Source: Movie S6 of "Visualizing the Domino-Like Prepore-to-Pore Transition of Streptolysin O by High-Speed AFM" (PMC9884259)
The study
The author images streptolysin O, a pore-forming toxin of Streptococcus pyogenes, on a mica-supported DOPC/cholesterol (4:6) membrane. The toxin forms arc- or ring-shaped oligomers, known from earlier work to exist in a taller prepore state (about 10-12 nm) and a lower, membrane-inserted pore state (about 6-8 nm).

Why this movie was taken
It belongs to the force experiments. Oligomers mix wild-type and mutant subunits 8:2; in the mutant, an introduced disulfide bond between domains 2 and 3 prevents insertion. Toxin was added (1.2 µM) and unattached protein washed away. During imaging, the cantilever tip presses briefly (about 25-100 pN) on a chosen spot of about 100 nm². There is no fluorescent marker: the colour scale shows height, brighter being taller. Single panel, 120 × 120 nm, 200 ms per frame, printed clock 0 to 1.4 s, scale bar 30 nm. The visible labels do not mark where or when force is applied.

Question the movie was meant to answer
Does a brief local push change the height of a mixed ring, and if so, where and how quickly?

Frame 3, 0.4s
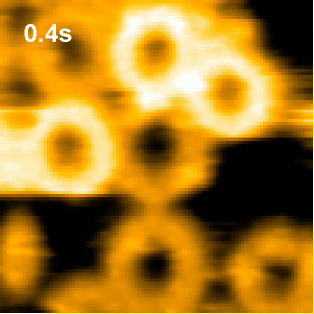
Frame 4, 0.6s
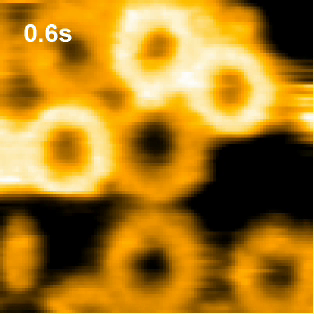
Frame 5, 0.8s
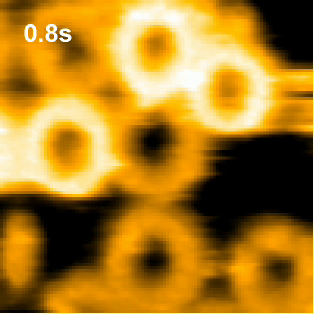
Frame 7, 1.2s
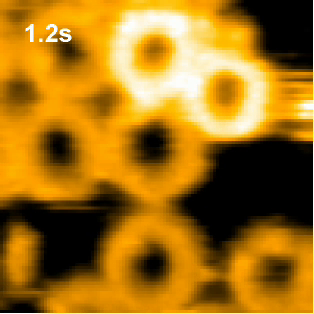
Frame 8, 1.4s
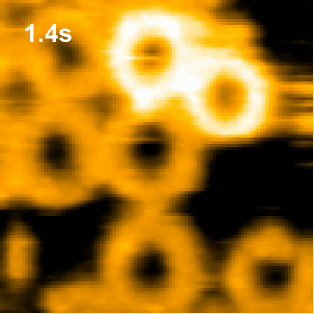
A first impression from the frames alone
A push on part of one wall is followed by loss of height around the whole closed mixed ring. Seen: the ring is tall all round at 0.8 s and low all round at 1.2 and 1.4 s, without a gap in its rim. The notes place a press patch of about 120 nm² on one side at 1.0 s. Known: disulfide-locked subunits oppose insertion, and domain 2 collapse lowers the ring. Inference: collapse passed from pressed to unpressed subunits and was not stopped by whatever locked members the ring held. At 8:2 mixing most full rings should contain some, but the number in this ring is unknown. The unpressed touching pair stayed tall, which argues against a general rise in imaging force. This is the effect the experiment was built to test, so the new information is its completeness and the limit of under 400 ms.

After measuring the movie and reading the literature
Pushed toxin ring drops, and its neighbour too
In the one push shown in this movie, the whole pushed ring of pore-forming toxin sank to its inserted height by the next readable image, as the paper reports, and so did a tall body touching its far side that the press patch did not cover; what carried the change is not seen.

Missing tests come first. The file has one push, no sham push, no readable image during the push and no marker for locked subunits. Cause and mechanism are therefore inferred; height before and after is what is seen.

Streptolysin O assembles into tall rings on the membrane, which sink as their subunits insert. Here the tip briefly pressed one spot on a tall ring mixed from wild-type and disulfide-locked subunits. In 1 of 1 pressed ring the rim is tall all round before and low all round in the first readable frame after. The rim signal falls from 238 to 158, near that of a ring low throughout, and the hole deepens. Neither of 2 clear unpressed tall rings fell, so display or general force change does not explain it. One unpressed box, on a low object at the lower-left edge, did darken (149 to 112); drift or shape change is likely but untested. The patch, about 122 nm2, sits on the lower-right outer wall, partly overhanging it.

The ring is not isolated. A tall body cut by the left image edge joins it away from the press, and sinks in the same interval, from 236 to 163. The first reader's control, the tall pair that stayed up, does not cover this body.

The push is probably the cause. The paper's 223 pushes at this mixture succeeded about one time in three, while my reading of its ageing data gives roughly 2 in 10,000 for spontaneous collapse in 0.4 s, ignoring imaging force. Relay between subunits is not seen here: the pressed frame is unreadable elsewhere. Support is borrowed from Movie S7, where the pressed ring sinks part by part; so low all round at once is 1 of 2. With random mixing some locked subunits were almost certainly present, but height does not show that each inserted.

The source paper reports this event as immediate transition on pressing, cites this movie, quantifies frequency and discusses locked subunits being carried along. Earlier work collapsed related rings by pushing their centres. Completeness in under 400 ms is thus the author's point, limited by frame time.

What is left is the touching body, unmentioned in what I read. Touching tall bodies followed in 1 of 2 movies. It may belong to the same assembly, may have felt stray force on the shared scan lines, or may have received the collapse by contact. S7's touching ring did not follow, but lay off the pressed lines. A decisive test would press one ring of a wholly visible touching pair, arranged across and then along scan lines, with sham pushes nearby.

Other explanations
1. Coincident spontaneous collapse: about 2e-4 per 0.4 s from Fig. 4; likelihood 0.03-0.05, allowing for tip-accelerated imaging. For: unpressed transitions are seen in other movies. Against: timing.
2. Display rescaling or general force change: against, stable tall and low controls; for, only the lower-left box that darkened; <0.02.
3. Direct tip collapse of much of the ring rather than relay: against, the patch covers only part of the outer wall; for, tip width, feedback overshoot and force outside the patch in frame 6 are unknown, and the left body also fell; 0.2.
4. For the left body (1 event): (a) part of the same oligomer or a fused arc, 0.4; (b) stray force or feedback overshoot, since it shares scan lines y 66-76 nm with the patch while both tall rings that stayed up do not, 0.35; (c) collapse passed between two distinct touching oligomers, 0.12; (d) coincidence, 0.13. S7's neighbour (did not follow) argues against obligatory transfer but lies off the patch's lines, so it does not test (b).

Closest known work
Nearest: PMC9884259 (opened), the same event, movie and conclusion. Left as new: only the unmentioned fall of the touching body, 1 event, cause untested.
PMC4714976 (opened in passages): AFM pushing collapses disulfide-trapped perfringolysin O prepores, which do not revert; it pushes the ring's centre for 1-5 s so force is shared by all subunits, with no wild-type mixture.
PMC4381977 (opened in passages): mixed wild-type/locked suilysin is strongly impaired at equal ratio and read as concerted insertion; no local push.
PMC9418332 (opened in passages): perforin-2 conversion propagates clockwise along a ring in high-speed AFM; acid-triggered, not force.
Its reference list names Munguira 2017 on lysenin insertion being independent of neighbours; not opened, lead only.

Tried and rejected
Ring height outside the press patch in frame 6: uniformly saturated, no information. Remapping S7's press frame to see whether collapse had begun: much of the rim below the patch still looks tall, but slow-scan direction is unknown and the mapping extrapolates at the tall end, so no delay is claimed. Scan tail as the sole cause of the left tall body: rejected because pore-height protein stays there after the press. Drift registration was inconsistent, so rings were re-centred frame by frame; patch placement is uncertain by a few nm. Lower-left low object: its box fell after the press, noted against steady controls and not explained. Two searches worded for neighbouring complexes showed no title or opening reporting ring-to-ring relay in this toxin family; that is weak evidence of absence.

